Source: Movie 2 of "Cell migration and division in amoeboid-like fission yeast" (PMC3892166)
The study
The authors ask what the cell wall does in Schizosaccharomyces pombe shape and division. They use cells lacking pck2, one of two protein kinase C homologues, needed to activate enzymes that make wall glucans. The wall is digested with lytic enzymes, then the cells are left to recover in sorbitol-containing medium. These "RP-pck2Δ" cells rebuild only a weak or partial wall.

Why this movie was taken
It is part of the basic description of how RP-pck2Δ cells behave over time. It is a single-panel, label-free DIC time-lapse; grey levels report optical relief, not a marker. Images were taken every 15 min. The caption gives 150 min in total, but the file has 9 frames, which would span 120 min at that interval. No clock or scale bar is visible in the frames shown; the sorbitol level for this movie is not stated.

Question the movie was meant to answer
How do the shape and outline of a cell with a defective wall change over time, and where on the cell?

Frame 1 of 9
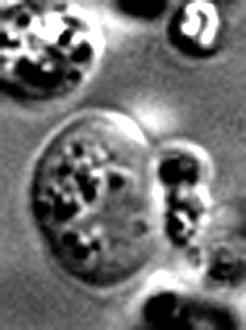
The large central cell is a fission yeast that has lost its rod shape: its outline is a broad, smooth oval, with no growing tips and no septum visible. In a normal S. pombe cell, turgor pushes the plasma membrane against a stiff wall of α- and β-glucans and galactomannan. New wall is added at the tips, where polarity proteins and actin direct secretion, so the cell stays a cylinder as it lengthens. Pck2 helps activate the glucan synthases, so after enzymatic digestion these cells rebuild only a weak or partial wall, while sorbitol lowers the osmotic drive that would burst them. The experiment asks what the surface does when pressure and growth continue behind such a wall, and whether it yields everywhere or at particular sites.

The cell looks intact at this point, with a continuous rounded edge, as expected when membrane tension is poorly resisted by any shaped wall. Its granules and vacuole-like bodies are gathered on the side away from the small neighbour, leaving smoother cytoplasm that may include the nucleus. A bright crescent lies along the shoulder near that neighbour. It could be a locally different wall or a gap beneath it, but DIC shading also brightens edges facing one way, so one frame cannot decide.

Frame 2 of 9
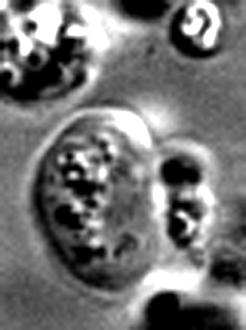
The cell has begun to lose its even oval: the shoulder next to the small neighbour has moved outward by a few percent of the cell's width and looks fuller and squarer, while the flank leading up to it has flattened. The bright crescent has stayed at that shoulder and become broader, by roughly half in area, which favours a real local difference in the surface there over shading alone, although a small tilt or focus change could add to it. The wall is probably yielding more at this site, so turgor pushes the membrane out where resistance is lowest, although local secretion of new membrane and wall could produce the same fullness. A diffuse, out-of-focus brightness lies just outside the same shoulder and has not changed since the first frame, so a small outgrowth above or below this plane cannot be excluded. The rest of the edge remains smooth and continuous, with no sign of lysis.

Inside, the granules and vacuole-like bodies still lie mostly on the side away from the neighbour, but they have rearranged into a more compact lengthwise band. Fifteen minutes is ample for such traffic, so the cell is probably alive, with its cytoplasm moving independently of the slower change in its surface.

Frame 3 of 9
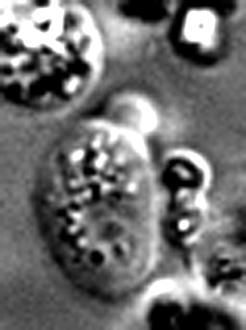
The weak shoulder has now given way: a rounded, smooth bulge stands out there, a little over a third as wide as the body. This supports the earlier reading of the crescent as a real local difference in the surface. It was not visible in focus 15 minutes ago, but the diffuse brightness beside this shoulder and a clear focus shift mean a smaller bulge could already have existed out of plane. Turgor probably drove membrane and cytoplasm through a thin spot or gap in the wall. The narrowed base suggests that firmer wall around the opening still holds, and the bright arc across it may be that wall's edge.

The bulge appears free of large granules, so mainly fluid cytoplasm may have entered. The body end beneath it has flattened slightly, as if volume moved outward, though focus has also shifted. The body keeps its relief and outline, which argues against lysis. Polarised tip growth is less likely, since it usually extends a cylinder gradually, but local secretion may help supply the new membrane. A vesicle that has already pinched off cannot be excluded.

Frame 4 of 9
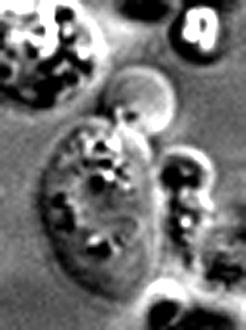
The cell keeps inflating the same bulge instead of yielding elsewhere: in 15 minutes it has grown from a little over a third to about three-fifths of the body's width, and is now almost spherical. That shape fits a membrane with little stiff wall, swelling evenly under turgor. The base has stayed much narrower than the bulge, so firmer wall probably still rings the opening.

Granules have gathered beneath the base, and a small body now sits just inside the bulge. This suggests that cytoplasm is passing through an open neck and weakens the pinched-off vesicle idea, although overlap in depth remains possible. The body end has tapered on the side away from the small neighbour, consistent with some contents moving out.

Membranes stretch only a few percent before rupturing, so the extra surface was probably supplied by membrane flowing from the body, unfolding or secretion. Both compartments keep continuous outlines, with no sign of lysis.

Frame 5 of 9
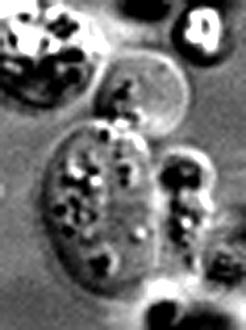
The cell is still emptying itself through the same opening: the bulge has widened from about three-fifths to about five-sixths of the body's width, at least doubling its volume if it is near spherical. Meanwhile the body has become slightly shorter and narrower, and its flank away from the small neighbour has drawn in. The body's visible loss in this interval looks smaller than the bulge's gain, so transferred cytoplasm probably explains only part of the swelling unless the body also thinned in depth; water uptake or growth may supply the rest. Focus changes make this balance uncertain.

Several granules now lie inside the bulge on the neck side, and others sit just beneath the opening. This strengthens the case for an open neck that passes organelles as well as fluid. The bright edge across the base persists, as expected if firmer wall still confines the opening while the bulge's own surface yields.

The bulge is flatter where it meets the large granular cell, probably because that neighbour obstructs a soft surface. Both outlines remain continuous, so the cell has not visibly lysed.

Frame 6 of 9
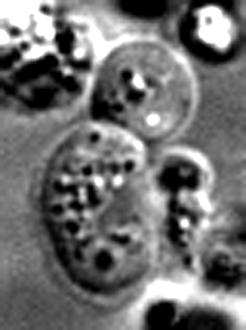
The cell body is now visibly pulling back as its contents move outward: its edge has retreated along the flank away from the small neighbour, and it is a little narrower and shorter, while the bulge is nearly as wide as the body. A faint second contour has appeared outside the retreating edge, along that flank and around the far end. On the flank it lies about where the cell's edge first stood, so it is probably weak wall left behind as the plasma membrane retracts, although a focus halo may add to it at the far end.

The bulge's volume has risen by perhaps a quarter to two-fifths, a slower proportional gain than before, as expected if the pressure driving flow is easing or the opening is narrowing. The body's loss is of similar size, so transfer could account for most of this gain. Organelles that crowded the neck side have reached the bulge's middle.

The junction has changed. The bright granules across it have gone, and a smooth, continuous edge now caps the body beneath the bulge. The neck may be narrowing or closing, or it may lie outside this focal plane; no septum is visible, so this is not evidence of ordinary cytokinesis. Neither compartment shows lysis.

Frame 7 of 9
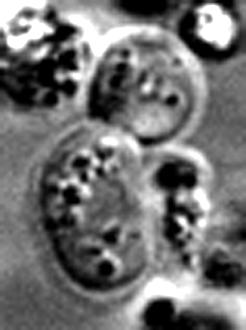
The cell is still enlarging the same bulge, which is now about as wide as the body and has gained perhaps a third or more in volume if near spherical, well short of the early doubling. The body's outline has shrunk only slightly in this interval, so transfer of contents alone may not explain the gain; water entry or growth probably contributes, though volume lost in depth would be missed.

Inside the bulge, organelles that were clustered have spread along the side facing the large granular cell and across the middle, so its cytoplasm is still being rearranged. The body's granules have also shifted toward the junction, where the capping edge now looks less continuous. This weakens my earlier suggestion that the neck was closing, although focus could account for it.

The second contour persists and is clearer along the flank and shoulder away from the small neighbour. It still traces roughly the cell's original outline, while the membrane has withdrawn inside it by nearly a tenth of the cell's first width. That gap, absent at the start, fits a plasma membrane retracting from a wall that stays in place better than it fits a halo moving with the edge. Neither compartment has visibly lysed.

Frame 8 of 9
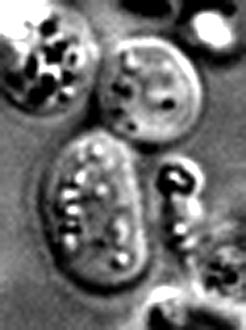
The bulge has stopped enlarging, or nearly so. It is still about as wide as the body and perhaps slightly smaller, though a clear focus shift (many body granules turn from dark to bright) makes small size changes unreliable. After the slowing gains of earlier frames, a plateau fits a falling pressure difference between the compartments, a restricted neck, or new wall beginning to stiffen the bulge; the frames cannot separate these.

The body has tapered toward the junction into a blunt cone, and its flank beside the small neighbour is straighter, consistent with lost contents and a membrane that no longer fills the former oval. A narrow dark boundary now separates much of the cone from the bulge. The neck may have narrowed or closed, or its opening may lie in another plane; no septum is visible.

The second contour is fainter in this focal plane but can still be followed along the flank away from the small neighbour, outside the narrowed body. Its fading with refocusing therefore says little against its being wall left behind. Organelles remain in both compartments, and neither has visibly lysed.

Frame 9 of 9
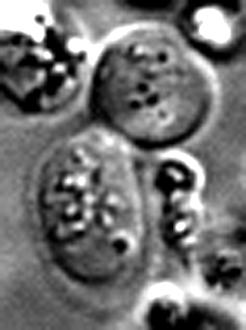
The cell has resumed enlarging the bulge, so the plateau I described last time was probably a pause or a focus effect. The bulge is now about a quarter wider than the body and at least half again larger in volume than in the previous frame, if near spherical. The body has become only slightly shorter and narrower in this interval, so transferred contents probably explain part of this gain, with water uptake or growth supplying the rest; refocusing makes these estimates rough. The bulge flattens beside the bright neighbour, as a soft, poorly walled surface would.

The body itself is still retracting. Its far end has drawn back toward the bulge, its granules have gathered in its middle, and the second contour is clear again on both flanks, with a wider gap at the far end. On the flank away from the small neighbour the contour stays near the cell's first outline, so it is most likely the old weak wall, left behind as membrane and cytoplasm move into the bulge. A halo may still exaggerate the gap at the far end.

No septum is visible, and the neck's state is unresolved. Over the movie, the cell yielded mainly at one shoulder, forming a single persistent bulge while its rear membrane withdrew, without visible lysis.

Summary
A fission yeast cell is a pressurised body held in shape by its wall. Without Pck2 and after wall digestion, the rebuilt wall is weak, so turgor can drive shape wherever resistance fails. At the nominal 15 min interval (the caption match is uncertain, so absolute times are too), the cell began as a smooth oval with a bright crescent at one shoulder (0 min), and that shoulder filled out by 15 min. By 30 min a single bulge stood there on a narrow base. It grew nearly spherical, and organelles appeared in it by 45–60 min while the body shrank, so cytoplasm very probably flowed through an open neck. From about 75 min the body's edge visibly withdrew inside a second contour, probably old wall left behind as the plasma membrane retracted. The bulge roughly matched the body's width by 75–90 min, seemed to pause at 105 min, perhaps because of refocusing, and was about a quarter wider at 120 min, when the far end had drawn back further. Membrane supply and some net growth or water uptake were probably also needed. No septum or lysis was visible, and the final state of the neck is unknown.

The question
This cell did not change shape evenly or by tip elongation. Two linked changes occurred at different places: one shoulder yielded and extruded a rounded bulge, and the membrane of the flanks and far end retracted as the bulge expanded. Frames 1–3 show the site and onset, frames 4–7 the enlargement and organelle entry, and frames 6–9 the retraction behind it. The movie answers where and how the outline changes clearly for this one cell, but only partly for the wider question: it has no wall marker and no comparison cell, so it cannot show that the wall was thinner at the shoulder. Nor does it show whether the two lobes separated or were both viable.

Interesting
1. The crescent marked the shoulder before the bulge was seen in focus. It could be a pre-existing wall defect or a site of polarised secretion; a diffuse brightness beside it also allows an early bulge out of plane. Confidence is moderate that it marks a real local difference, low on which. Glucan staining with Bgs4 and active-Cdc42 reporters, in three dimensions, would separate these.

2. By rough ellipsoid estimates, the body lost a quarter to two-fifths of its volume, and body plus bulge probably ended larger than the first cell. Transfer alone may therefore not be enough, but the size and timing of the excess depend on which edge is traced, so the frames do not show transfer first and growth later. Confidence is low, because depth is unknown. Three-dimensional volume imaging with a protein-mass measurement and changed sorbitol would test it.

3. A second contour surrounds the shrinking body from frame 6. Along the flank it stays near the cell's original outline while the membrane withdraws by nearly a tenth of the first width, as expected for wall left behind. In other recordings from this study, a wild-type cell under lytic enzyme and another bulging cell leave plainly empty walls behind as their contents escape. Confidence is moderate to high along the flank and moderate at the far end, where a halo may widen the gap. Imaging membrane and wall dyes together would decide.

